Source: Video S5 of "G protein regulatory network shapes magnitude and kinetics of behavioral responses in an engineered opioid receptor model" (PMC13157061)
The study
The authors use C. elegans carrying a transgene (tgMOR) that expresses the mouse mu-opioid receptor throughout the nervous system. They combine it with mutations in G protein signalling genes, apply fentanyl or vehicle, and measure locomotion in liquid.

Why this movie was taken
It is the drug-free (vehicle) recording for the egl-10 mutant; a companion movie shows the same genotypes in fentanyl. EGL-10 is an RGS protein (related to mammalian RGS6/7); bgg221 is a CRISPR-inserted stop cassette in its gene. Two adjacent wells are shown: tgMOR (left) and tgMOR; egl-10(bgg221) (right), each set up with four young adults in 40 µl assay buffer (M9 + 0.01% Tween-20). Transmitted light, no fluorescent marker shown; filmed with a stereoscope camera or a phone on an adaptor (which one is not stated). The clip lasts 20 s; the printed text reads "9 minutes after Assay Buffer is added". The scale bar is labelled 200 pixel; no physical length is given.

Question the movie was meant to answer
How do animals of each genotype move in liquid without the drug, and do the two wells differ?

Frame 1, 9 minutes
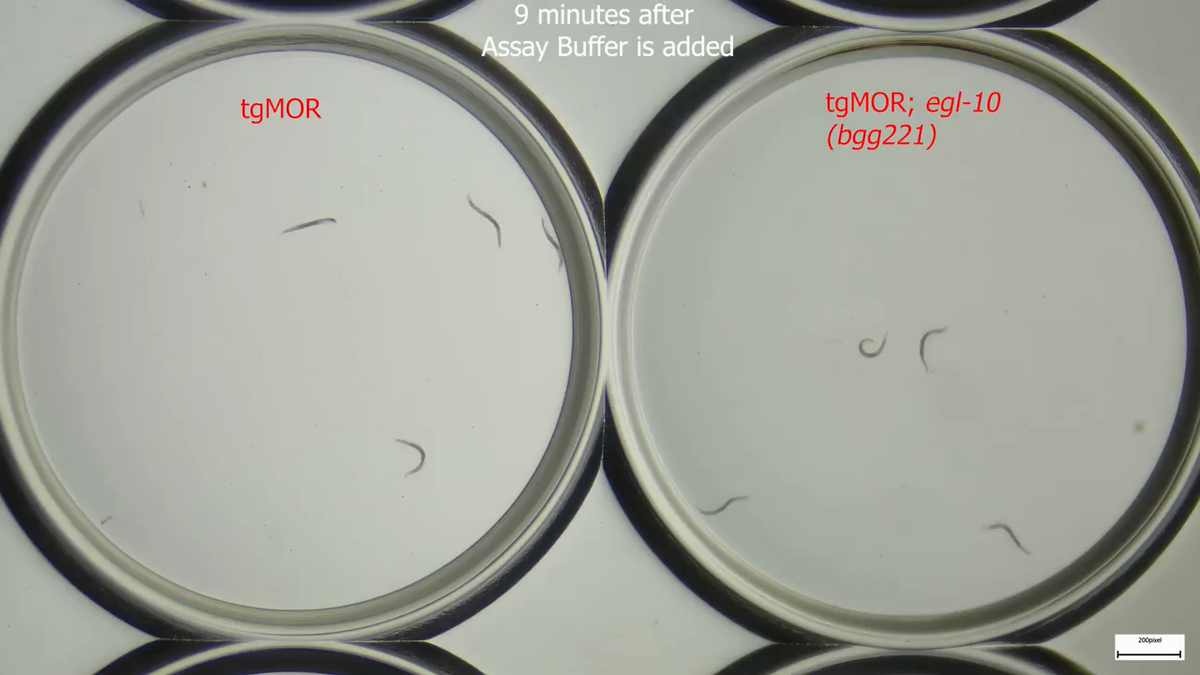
Each adult worm swims by throwing its body into alternating dorsal and ventral bends. Cholinergic motor neurons contract the body-wall muscle on one side while GABAergic neurons relax the opposite side, and proprioceptive feedback helps carry the bend along the body.

From other work, the Gαo protein GOA-1 restrains transmitter release from these motor neurons and opposes Gαq (EGL-30), which promotes it. EGL-10 speeds GTP hydrolysis on GOA-1, ending its signal, so egl-10 mutants have excess Go signalling and move sluggishly on plates. The transgenic mu-opioid receptor couples to the same Gi/o class, and fentanyl should engage this brake. With vehicle alone the receptor has no added agonist, so this recording tests whether losing EGL-10 already slows swimming.

Nine minutes into buffer, four adults are visible in each well, and both genotypes can bend. Among the tgMOR animals, one holds a C-shaped bend, one a shallow S, one is nearly straight and one lies against the wall. Among the egl-10 animals, one is curled almost into a ring, one is hooked and two are gently sinuous. These could be instants within a swim stroke or held postures; a single frame cannot separate them, so any difference in bending rate remains open.

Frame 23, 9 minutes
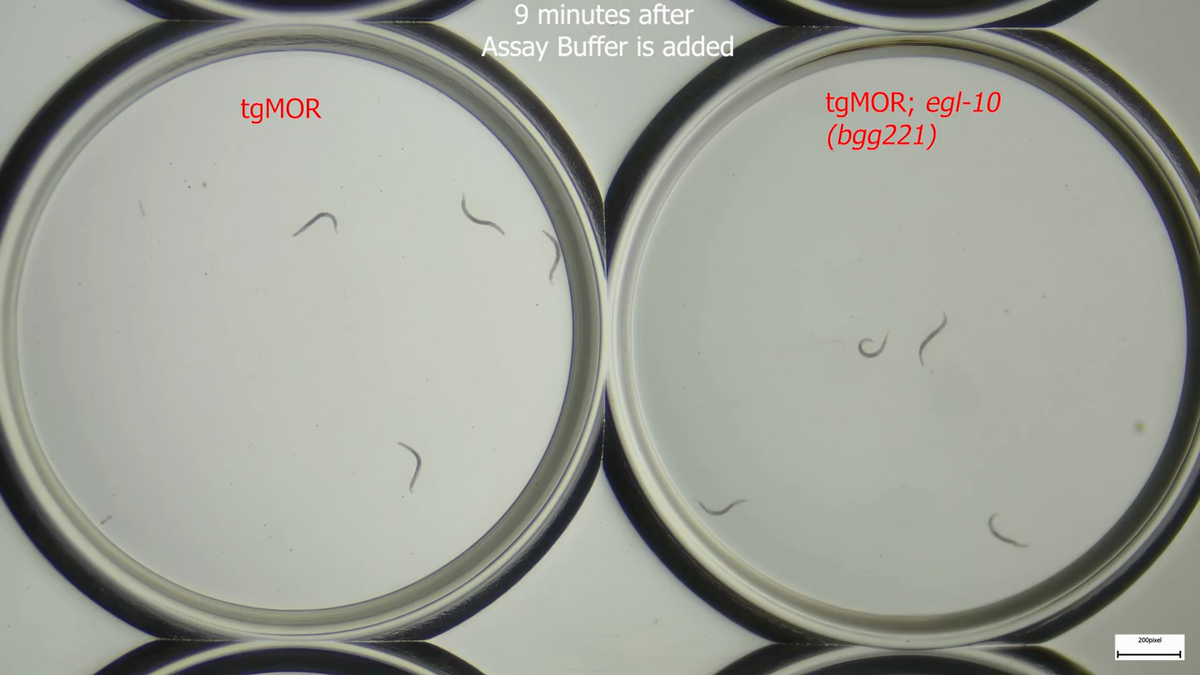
Seven of the eight adults are cycling through swim strokes, so most of the earlier postures were instants within a beat. In the tgMOR well, the lowest animal opens its C, bends to the opposite side and swings back, while the other three also change shape. Their motor circuits are therefore active without added agonist.

Three egl-10 animals also swim: the one beside the curled worm and the one at lower right each reverse their bend and return at a pace close to that of the tgMOR animals, and the lower-left one flexes more modestly. Losing EGL-10 therefore does not abolish rhythmic motor output; residual Gαq drive or other RGS proteins probably still limit the Go brake.

The near-ring egl-10 worm holds its curl throughout. This could be a pause, sustained one-sided contraction or poor health; reduced acetylcholine release alone does not readily explain a tight curl, and one animal cannot establish a genotype effect.

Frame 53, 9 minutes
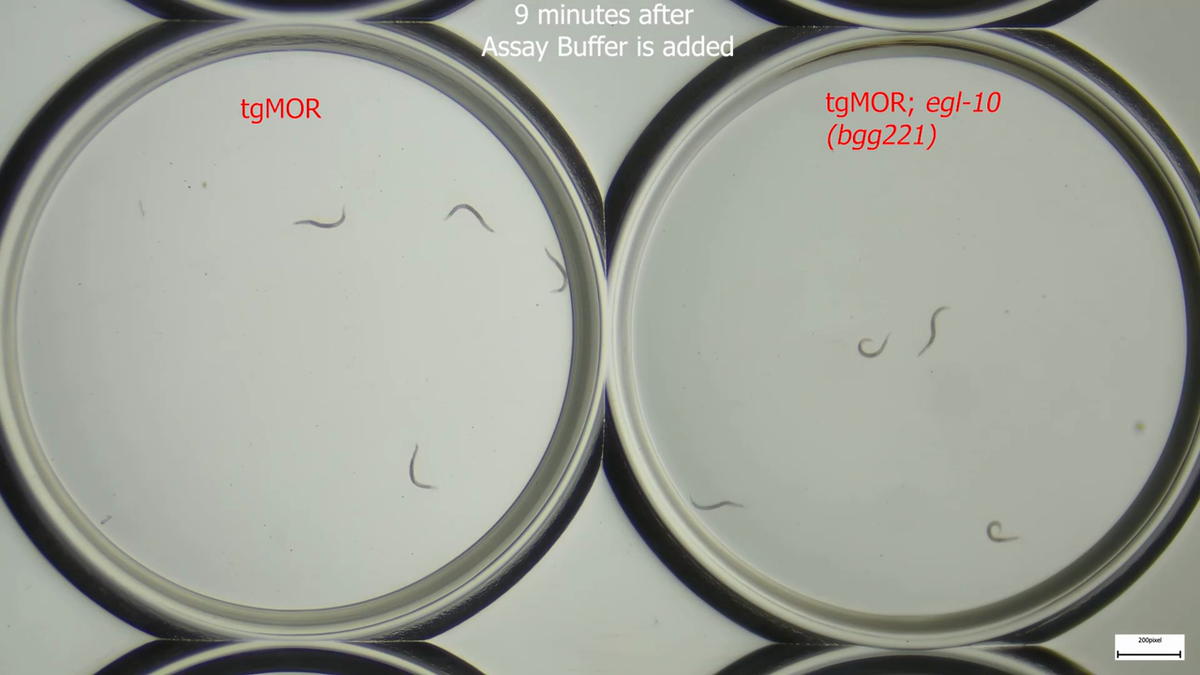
The tgMOR motor circuits keep up a regular swimming rhythm: the two upper free-swimming animals and the lowest one each reverse their bend, return to roughly their starting shape about two-thirds of the way through, then begin the next stroke. The egl-10 worm beside the curled animal returns at about the same point. At least in this animal, losing EGL-10 has not obviously slowed the rhythm.

The other egl-10 animals are less uniform. The lower-left one makes only shallow flexes, which could reflect weaker muscle drive or just individual variation. The lower-right one completes about one stroke, then pulls one end of its body into a tight hook instead of repeating its earlier shallow S. This may be a deep turning bend, as swimming worms sometimes make, or the start of a pause.

The near-ring worm still holds its curl. Its neighbour's hook shows that an active swimmer can bend this tightly, but does not explain why the curl persists.

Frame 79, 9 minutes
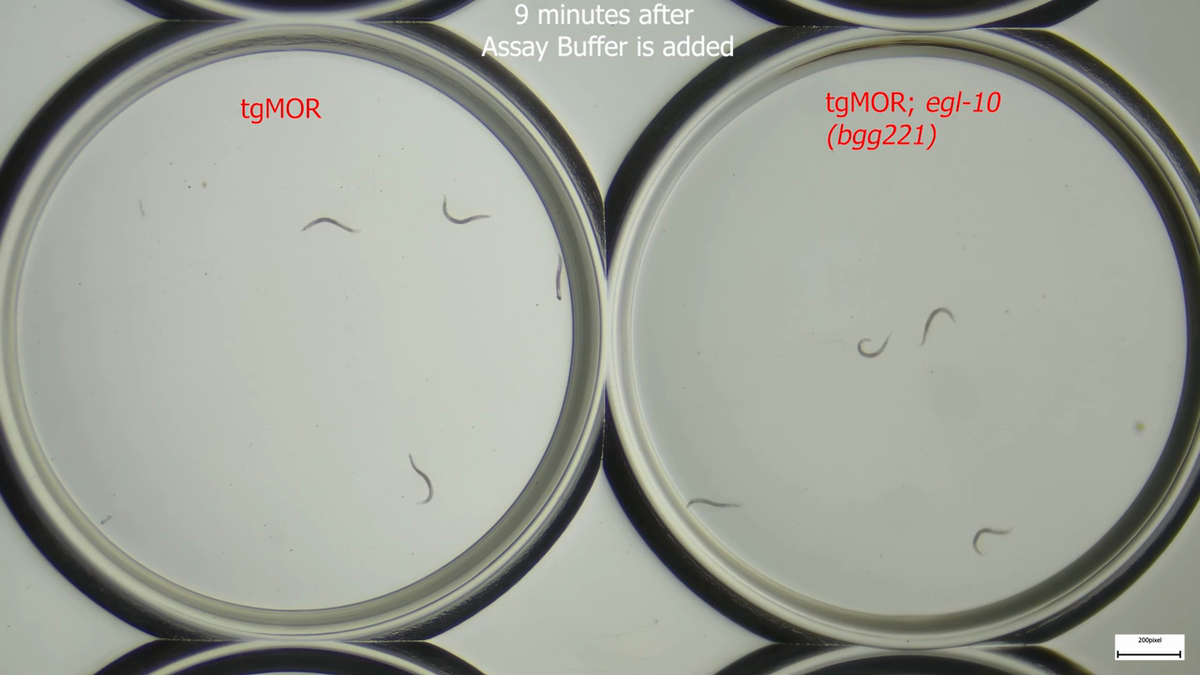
The lower-right egl-10 animal completes the deep bend it had begun, which favours a turn over the start of a pause. Its body curls tighter for about half the interval, then opens; the curve appears to have passed from one end of the body towards the other. Losing EGL-10 has therefore not prevented this motor circuit from generating a strong bend and releasing it.

The tgMOR rhythm also varies. The upper-right and lowest animals keep cycling, but the upper-left one stays nearly straight for about a third of a second before hooking one end and relaxing into an arch, so neither a brief lull nor a tight bend is specific to egl-10 animals.

The egl-10 worm beside the curled animal still alternates sides, taking about 0.73 s per cycle. The upper-right tgMOR worm takes about 0.6 s, but the lowest tgMOR worm takes about as long as the egl-10 animal, so this pace lies within the tgMOR range and gives no sign that excess Go signalling slows the beat. The lower-left animal still flexes shallowly, and the near-ring worm remains curled.

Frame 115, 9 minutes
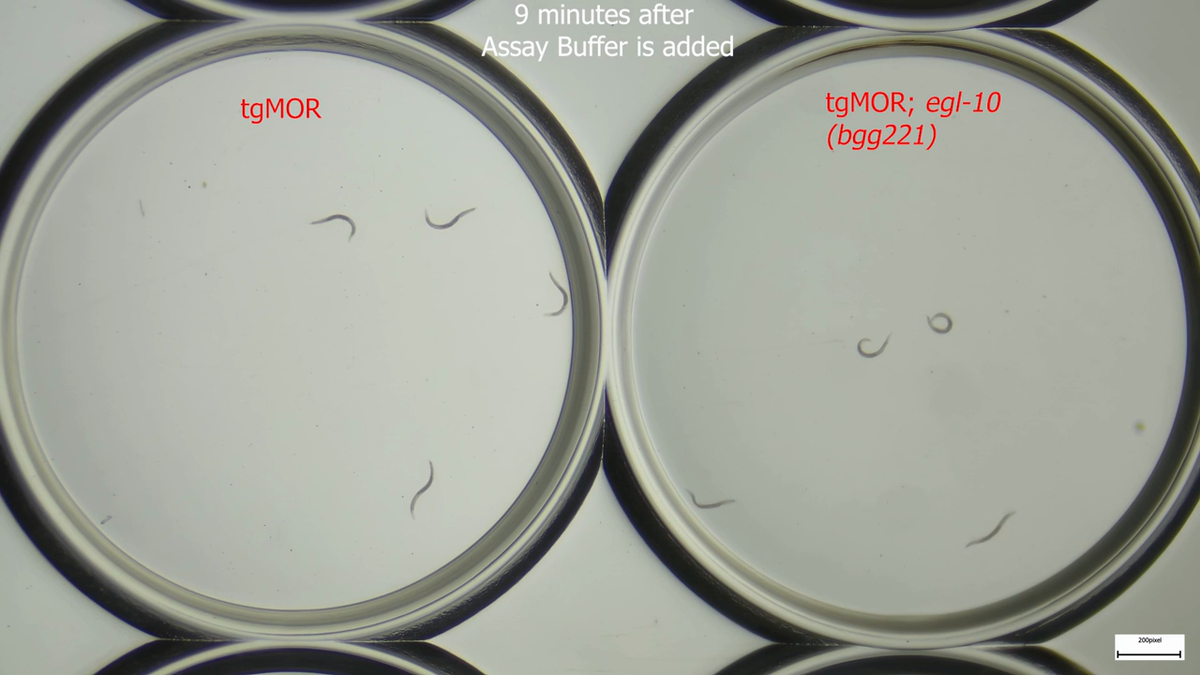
The egl-10 worm beside the curled animal leaves its stroke cycle for a deep turn: it passes through a shallow S, hooks one end, then tightens into a closed ring without alternating sides. Sustained contraction of one side of the body-wall muscle, with the opposing side relaxed, would produce this coil, so its motor neurons can still drive strong contraction. Whether it will release, as the lower-right animal did, is unresolved. That animal is swimming again, taking about as long per cycle as the lowest tgMOR worm, so its turn was followed directly by rhythmic output.

The tgMOR worm at the wall is nearly straight at first, then moves slightly clear and alternates full bends. Wall contact or a brief pause could have damped it. The same caution applies to the lower-left egl-10 animal near its own wall, whose flexes stay mostly shallow but end in a deeper bend. The original curled egl-10 worm still does not uncurl.

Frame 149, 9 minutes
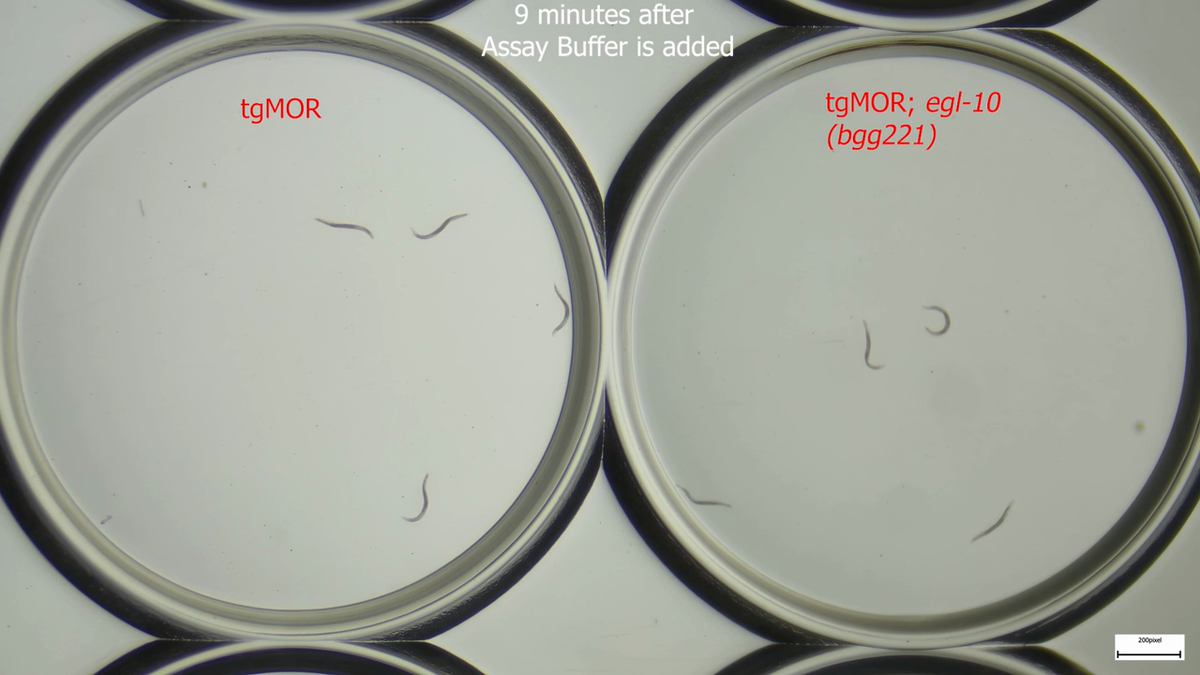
The longest-held egl-10 curl finally releases: the animal stays coiled, tightens to a closed ring, then throws most of its body nearly straight, leaving one end hooked. This weakens the idea of failing health or a permanent contracture and favours a prolonged coil or pause within an otherwise working motor program. What held it so long is unknown. Its neighbour also opens its ring and then swings through a hook into a broad C, so its coil was a completed deep turn. Opening probably requires the contracted muscle to relax while motor neurons drive the opposing side.

Meanwhile, the two lower egl-10 animals repeat their bends at about the same interval as the three upper tgMOR worms, completing roughly two cycles; the lowest tgMOR worm is slightly slower. Coarse sampling aside, these swimmers give no sign that EGL-10 loss slows drug-free beating. The lower-left egl-10 animal's bends remain shallow, so weaker amplitude is possible but unproven.

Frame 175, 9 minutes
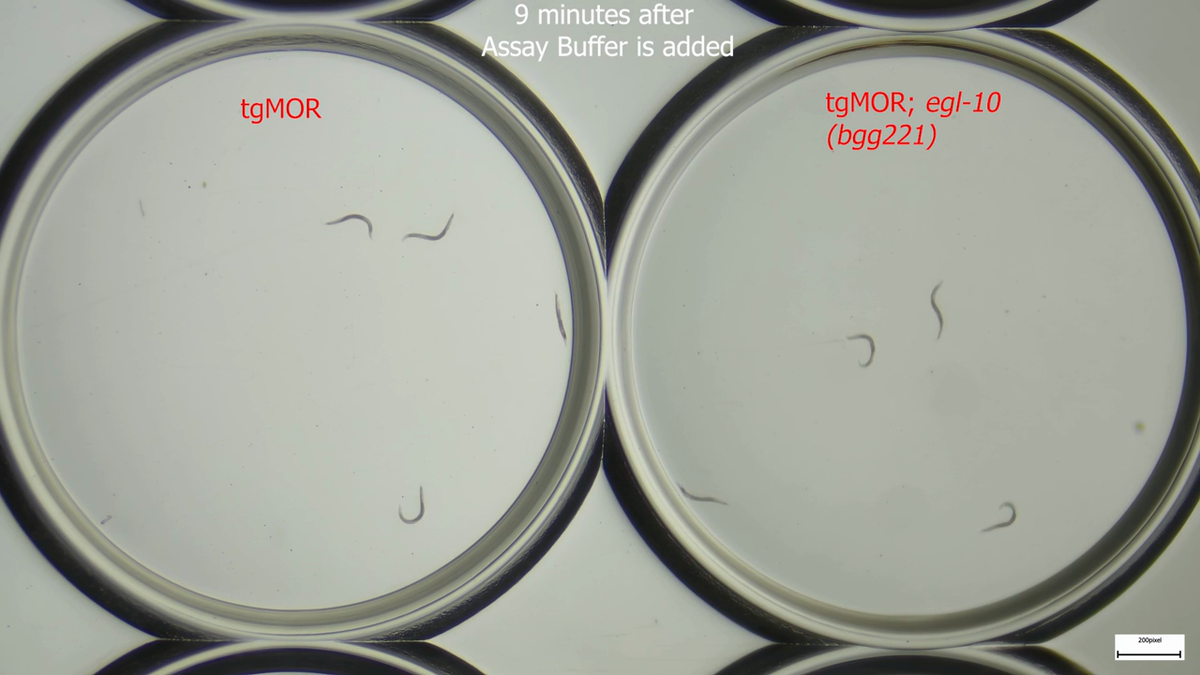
The egl-10 animals now spend less of the interval beating. The lower-right one stays almost straight and in place for about two-thirds of it, then hooks one end, probably a brief pause ending in a deep bend. The formerly long-curled animal does not resume regular swimming: its bend shifts to the opposite end and side, stays there for several samples, then spreads into a C. Its motor circuit can redirect a bend but is not sustaining alternation. Its neighbour resumes side-to-side bending, while the lower-left animal makes one shallow flex.

Meanwhile, the three free-swimming tgMOR animals each complete about one full stroke. The previous conclusion of no slowing therefore needs narrowing: active egl-10 beats can match the tgMOR pace, but interruptions may lower overall output. Excess Go signalling could reduce the drive that sustains swimming, though this is tentative, because the tgMOR worm at the wall also reverses its bend and then straightens, perhaps damped by contact.

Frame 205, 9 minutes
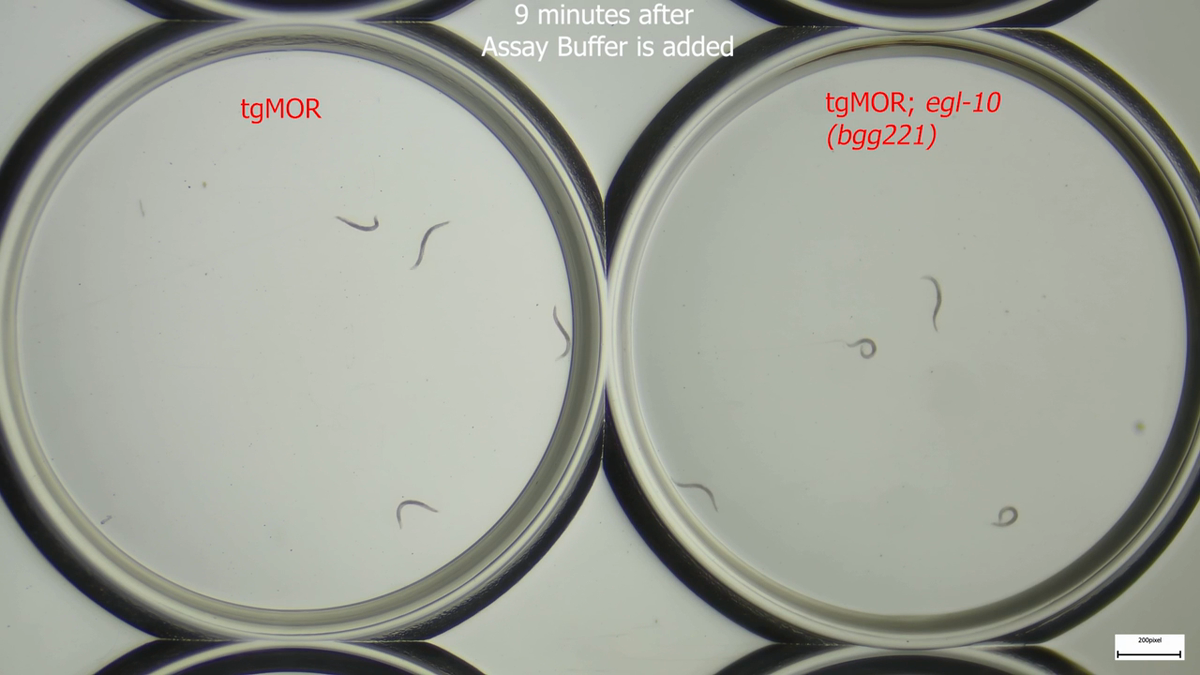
The tgMOR motor circuits produce both main behaviours here, rhythmic beating and a deep turn. The lowest tgMOR worm tightens its hook into a near-closed loop, then opens and bends the other way within the interval, so its one-sided contraction gives way promptly to drive on the opposing side. Its two upper neighbours keep cycling, and the worm at the wall resumes alternating bends, which favours an earlier pause or contact over a motor defect.

Two egl-10 animals are instead held in coils. The formerly long-curled worm winds up again from a hook to a ring, and the lower-right one turns its hook into a ring; neither has released. The lower-right animal's hook therefore did not lead straight back into swimming. The other two still beat, the upper one about as fast as the upper tgMOR worms and the lower-left one more shallowly.

Coiling itself is not specific to egl-10 loss, but its persistence may be. Excess Go signalling could impair the switch back to swimming, though this remains a guess from few animals.

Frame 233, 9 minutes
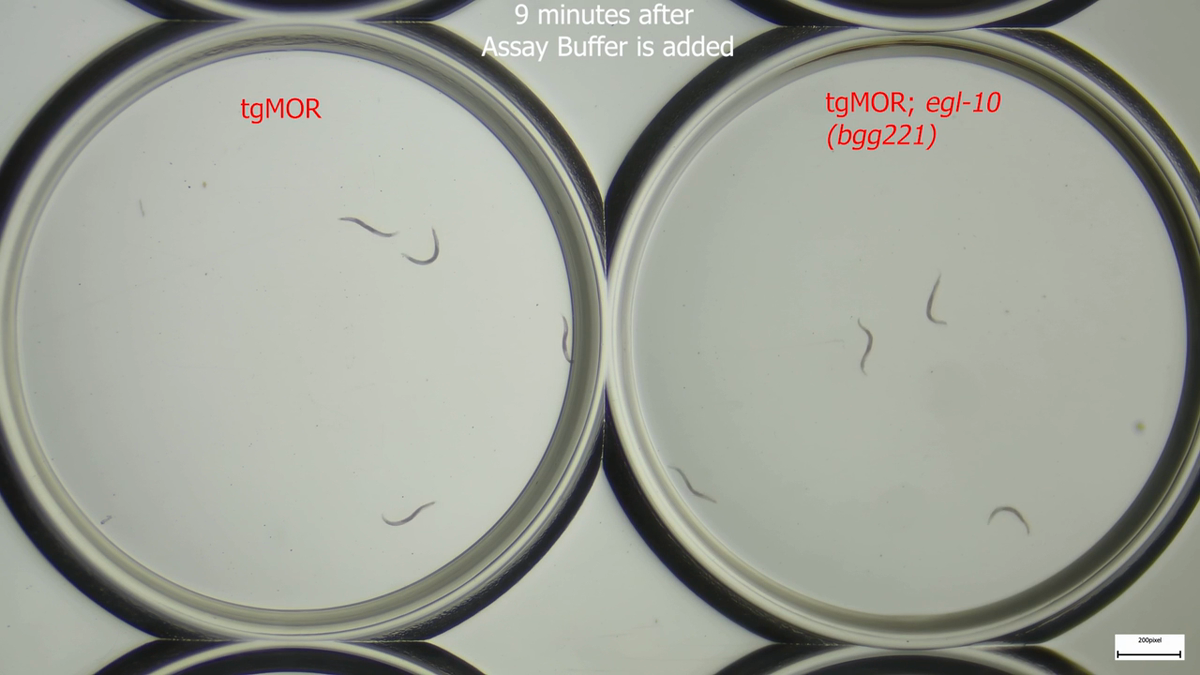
Both coiled egl-10 animals release, so their motor circuits can end a sustained one-sided contraction. The lower-right worm opens its ring almost at once, passes through a shallow S and forms a broad arch. The formerly long-curled animal holds its loop longer, then unwinds through a hook and a C into an S. Its opening is gradual, unlike its earlier abrupt straightening. This weakens the guess that EGL-10 loss blocks the exit from a coil, although slower or less reliable exit remains possible.

The upper egl-10 worm now makes only one slow reversal, from a shallow curve through nearly straight to an opposite bend, whereas its lower-left neighbour flexes repeatedly at about the pace of the upper-right and lowest tgMOR swimmers. Excess Go signalling could make motor drive intermittent without changing the pace of active beats. However, the upper-left tgMOR worm also lingers nearly straight before its opposite hook, so slow phases alone do not distinguish the genotypes.

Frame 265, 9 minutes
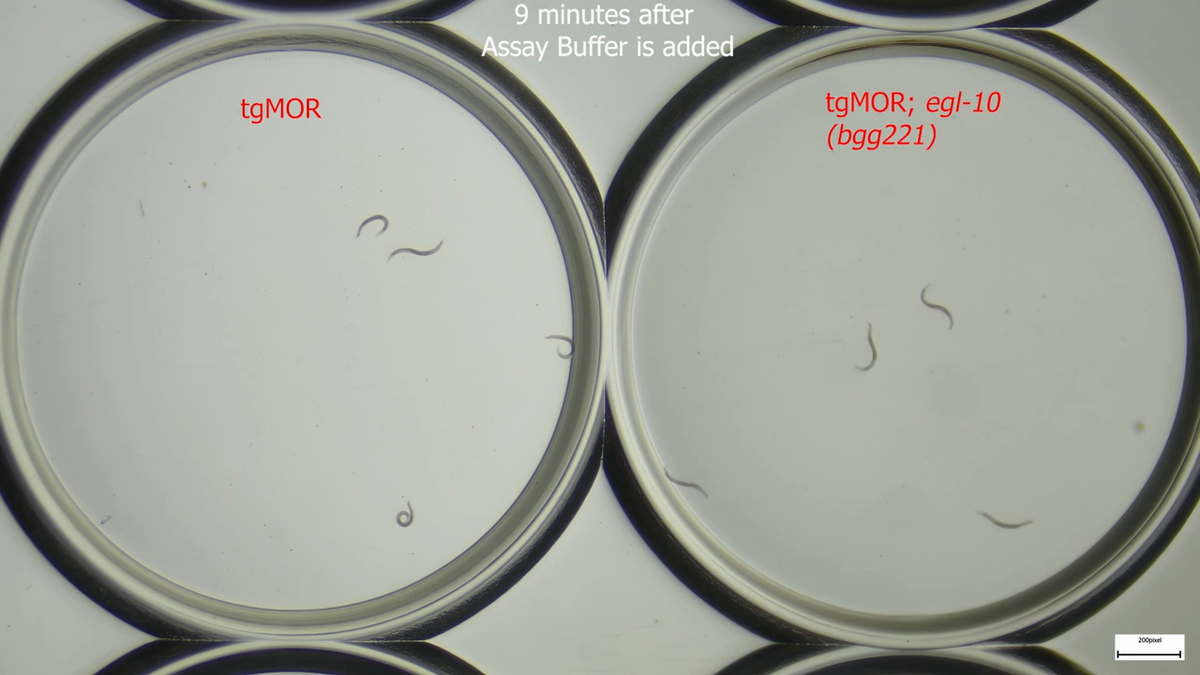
The lowest tgMOR worm now coils and stays coiled: it tightens from a shallow bend through a hook into a ring and remains closed for more than half the interval. Sustained contraction along one side, with the opposing muscle relaxed, probably holds the ring. Its previous turn opened promptly, so one animal can vary between brief and prolonged coils, and coil persistence is no longer good evidence for an EGL-10 effect. The tgMOR worm at the wall also folds into a tight bend as the interval ends.

Neither recently uncoiled egl-10 worm coils again. The lower-right animal returns to alternating bends. The formerly long-curled one flexes irregularly, mainly at one end: it swings that end to the opposite side over about half a second, straightens, then hooks it again towards the same side. Its upper neighbour keeps a hook for most of the interval before opening into an S. The lower-left worm completes a cycle in about 0.67 s, quicker than the upper-right tgMOR swimmer, whose cycle has lengthened to nearly 0.9 s.

Two of four egl-10 animals thus show slow or irregular output, consistent with intermittent drive under excess Go signalling. However, the upper-left tgMOR worm also lingers in a U before reversing, so the genotypes still overlap.

